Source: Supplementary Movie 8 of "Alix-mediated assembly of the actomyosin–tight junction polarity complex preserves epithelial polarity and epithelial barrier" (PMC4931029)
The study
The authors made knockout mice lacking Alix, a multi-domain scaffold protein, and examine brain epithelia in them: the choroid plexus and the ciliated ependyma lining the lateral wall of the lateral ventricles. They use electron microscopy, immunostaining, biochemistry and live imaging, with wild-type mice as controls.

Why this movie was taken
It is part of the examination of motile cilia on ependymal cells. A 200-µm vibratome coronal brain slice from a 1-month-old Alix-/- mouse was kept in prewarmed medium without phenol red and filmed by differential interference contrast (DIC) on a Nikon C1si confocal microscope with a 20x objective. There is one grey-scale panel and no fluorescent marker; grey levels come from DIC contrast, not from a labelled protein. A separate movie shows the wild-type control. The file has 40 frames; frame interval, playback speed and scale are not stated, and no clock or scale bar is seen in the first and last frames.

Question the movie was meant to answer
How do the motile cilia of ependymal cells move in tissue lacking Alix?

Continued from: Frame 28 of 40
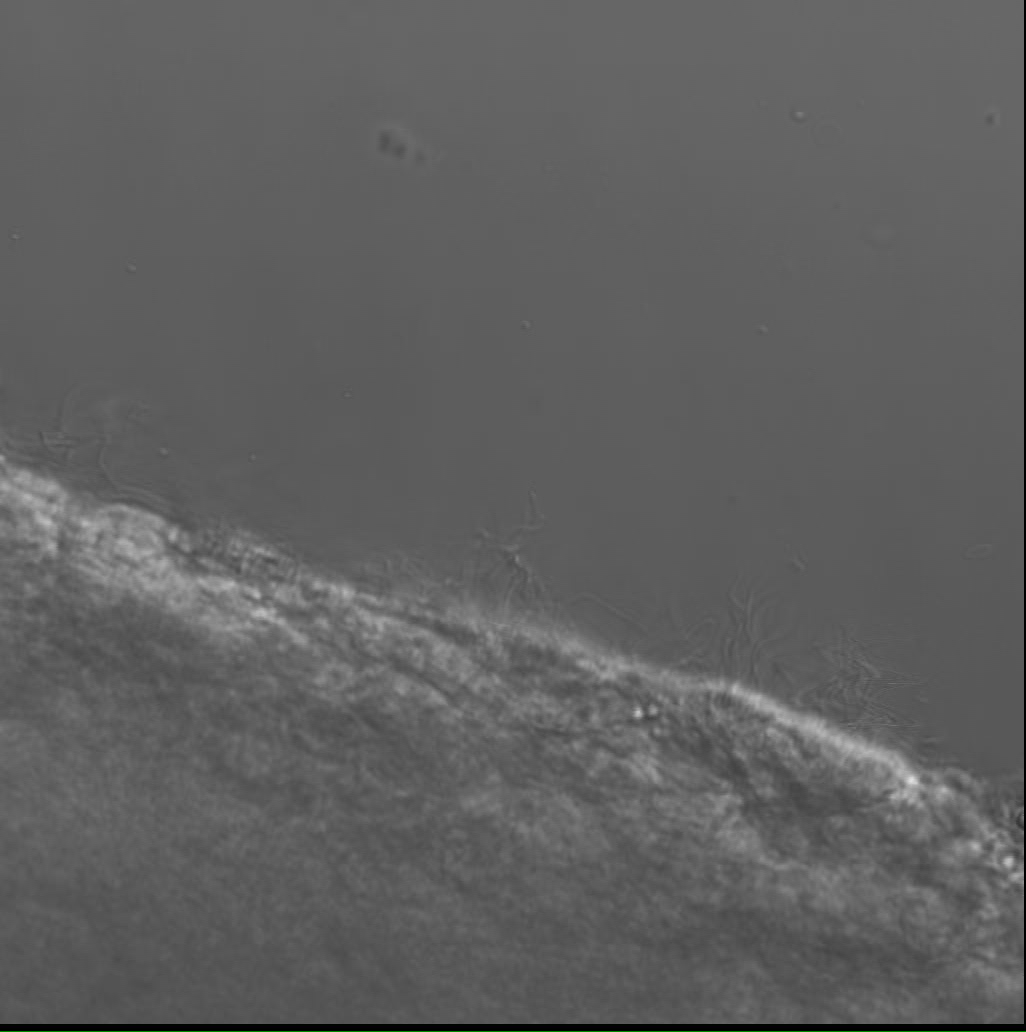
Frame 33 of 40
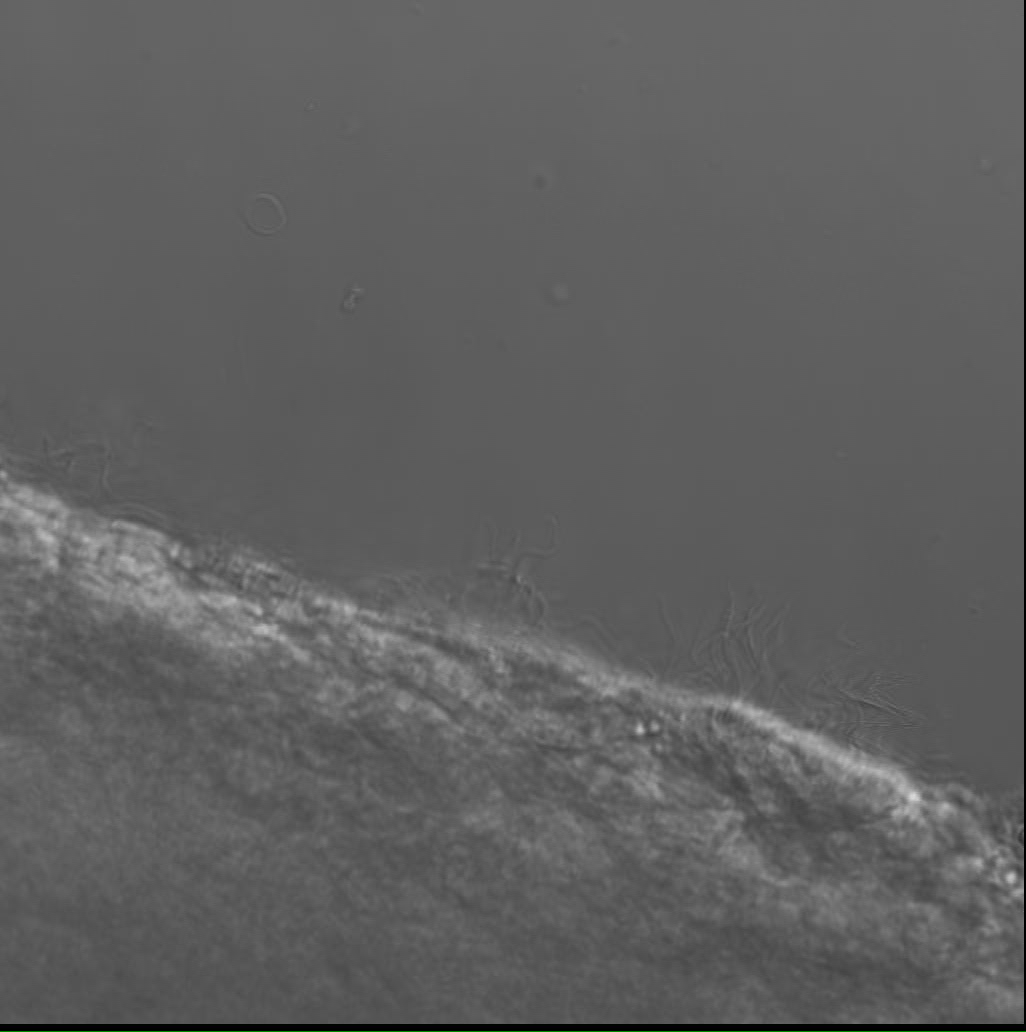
The ependymal cells without Alix keep their cilia moving. The lowest tuft remains a set of zigzags from frame 29 to frame 33, and the streaks that point down the wall in frame 33 are paired with returning limbs, so its shafts are still reversing many times per frame. The middle tuft alternately narrows and forks before opening into separate curved shafts, with low arcs on its flanks by frames 32 and 33, so it spreads as widely as it did early on. The hooked shaft beside it now lies across the up-wall edge of the bundle in every frame, a slow shift that sets it apart from the quickly changing shafts. Farther up, outer shafts curve and show sharp kinks, as expected if they bend during the scan, above the same compact core. Their lower parts may be entangled, while their free ends still move.

The earlier cluster leaves almost straight away from the wall. Between frames 32 and 33, a ring-like body, perhaps a membrane vesicle, and two others probably shift away and up-wall together. The current therefore spans much of the medium, but its source remains unknown.

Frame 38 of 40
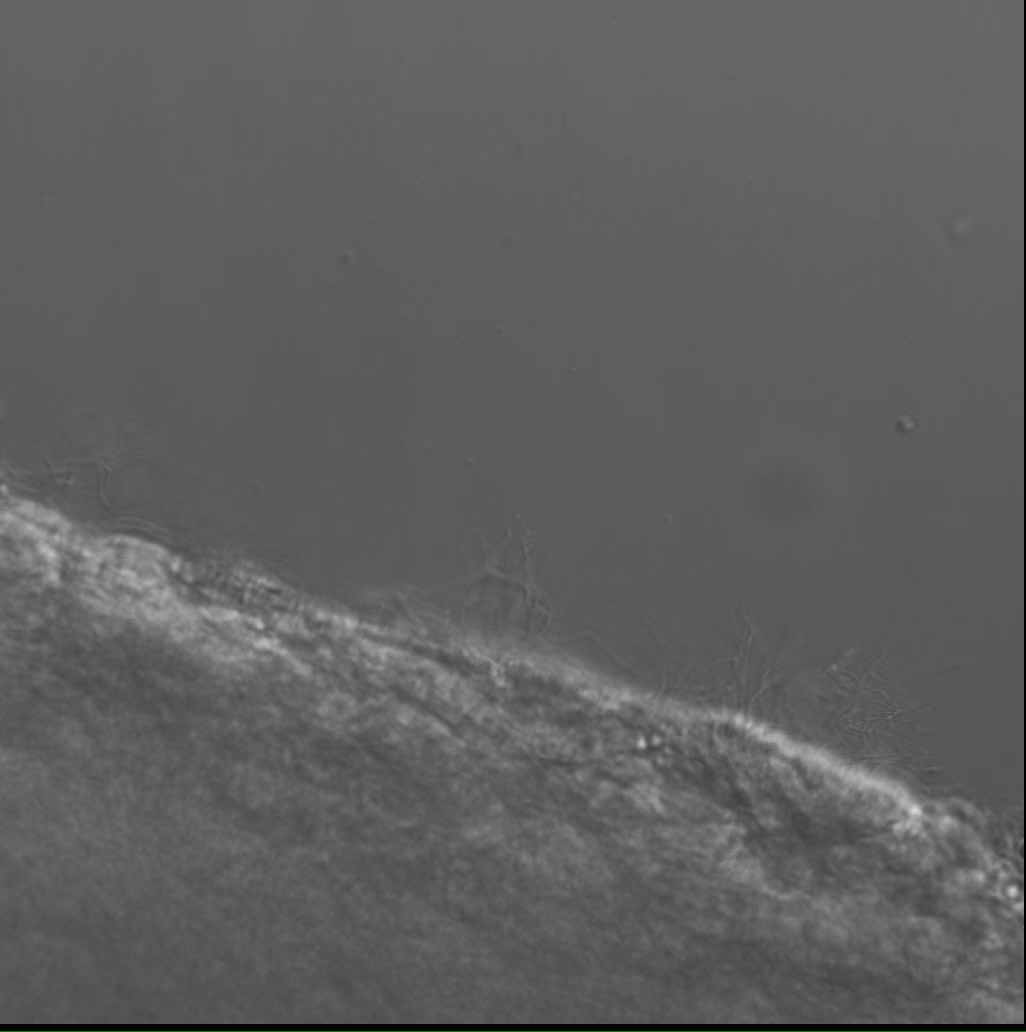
Ependymal cells lacking Alix are still moving their cilia near the end of the recording. The lowest tuft shows hooked outlines in frame 34, streaks close to the wall in frame 35 and a mesh of jagged, crossing segments by frame 38. All probably come from shafts reversing during the scan, so the mesh does not show that they have lost a common axis.

The middle tuft narrows and forks, and changes as completely between frames as the lowest one, so neither is clearly the more active. Fewer of its shafts are distinct by frame 38, but focus could explain this as well as weaker beating. The hooked shaft still lies across its up-wall edge. Farther up, shafts draw into a peak above the persistent core, and the fallen strand stays as a low arch near the wall. By frame 38 a bright rounded body sits at the outer edge of the lowest tuft.

The ring-like body and two others shift together away from the wall and up along it between frames 33 and 34, supporting the earlier match. One can probably be followed to frame 36 at a similar pace. The current is thus fairly steady, but its source is still unproven.

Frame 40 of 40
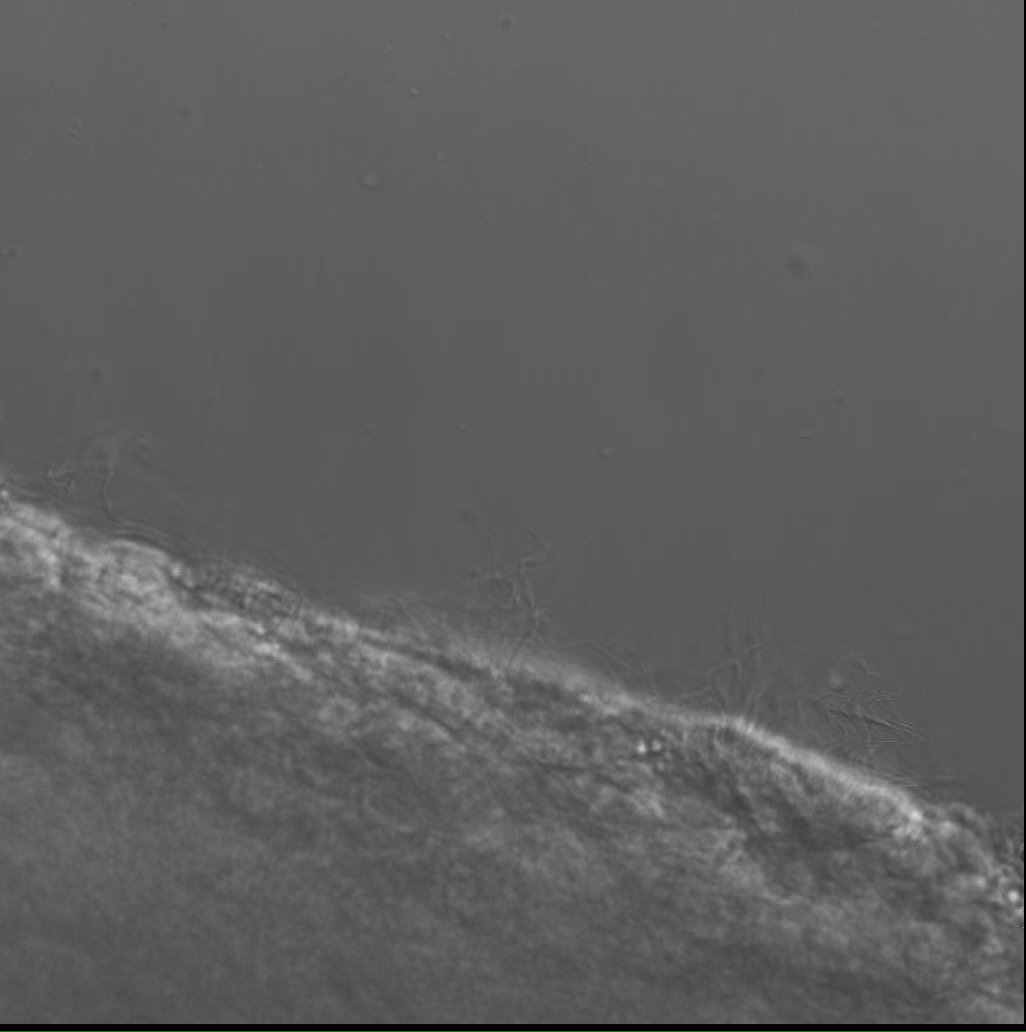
Cilia without Alix are still beating when the recording ends. The middle tuft opens from a few distinct shafts into a wider, raised fan in frame 39, then draws in with S-curved shafts by frame 40. Its sparse look in frame 38 was therefore probably focus or beat phase, not failing motion. The lowest tuft shows strong streaks pointing down the wall in frame 40, again one limb of its zigzag, so it is still reversing quickly. Farther up, the peak drops into kinked, hooked tips above the persistent core.

A small body far from the wall moves away and up along it by similar steps in both intervals, so the current persists, its source still unproven. A bright body at the outer edge of the lowest tuft moves only a small fraction as far, so it is probably caught among the cilia or in slow fluid beside them.

Overall, loss of Alix does not abolish ciliogenesis or motility here, and dynein-driven bending is probably preserved. Within the lowest tuft the shafts beat largely in step. Between tufts, each frame spans too many beats to separate altered coordination from ordinary phase differences. Any subtler defect needs the wild-type comparison and faster imaging.

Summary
Ependymal cells carry tufts of motile cilia that normally bend when axonemal dyneins slide microtubule doublets, moving cerebrospinal fluid along the ventricle wall. In this Alix-/- slice, tufts were present at frame 1, and three kept changing shape through frame 40 while the wall only drifted. Because the frame interval is unknown, times are frame numbers.

The lowest tuft showed zigzags in every frame, drawn by shafts reversing during the scan. One cycle took about a twentieth of the picture height, so roughly twenty beats probably pass per frame, and streaks that seem swept down the wall are one limb of the zigzag. The middle tuft was different in every frame, upright, forked, leaning or splayed, without a lasting fall in reach. The tuft farthest up moved its outer shafts above a compact core that changed less. Its long outlying strand bent toward the wall from frame 12, lay against it by frame 16 and stayed as a low arch to frame 40. Several bodies followed across frames 16-40 moved away from the wall and up along it, about a shaft's length per frame and far more than the slice's drift, showing a current of unproven source.

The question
The movie answers the question partly. Cilia lacking Alix beat actively and repeatedly to frame 40: a steady current could not reverse shafts many times in one frame. In the lowest tuft the turning points line up across the tuft, so its cilia beat largely in step, which suggests that many basal bodies there share an orientation. Coordination between cells is unresolved, because each frame spans many beats. Absolute frequency, effective-stroke direction and cilia-driven flow remain unmeasured. The wild-type movie also has a tuft that sways little beside one that sweeps widely, so uneven motion alone is not a mutant trait. In the study's bead movies, which the authors describe as showing slower ependymal flow without Alix, mutant beads move little between frames while wild-type beads move too far to match, but frame intervals are not stated. Motile cilia and weak flow could therefore coexist.

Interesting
First, the upper tuft's core persists while its outer shafts beat. Lower parts of the shafts could be entangled or stuck together. Confidence is moderate for the quieter core and low for the cause, since focus or slicing damage could contribute. High-speed imaging of that tuft, then electron microscopy of the same cell, with wild-type slices prepared identically, would test this.

Second, a bright body stays at the edge of the lowest tuft in frames 38-40 while a body farther out covers several times the distance. It may be caught on cilia, or fluid close to the wall may be slow. Confidence is high for the difference in movement and low for its meaning. Bead tracking near and far from the wall, before and after blocking dynein, would separate these.

Third, the outlying strand collapses (frames 12-18), a long curled filament beside the upper tuft disappears after frame 6, and thin filaments lie free of the wall, hooked in frames 1 and 22 and wavy in frame 29. They resemble weak or shed cilia, which could help explain sparse stretches, but they may be debris. Confidence is low. Acetylated-tubulin staining of collected medium, compared across genotypes and with gently dissected whole mounts, would test shedding.

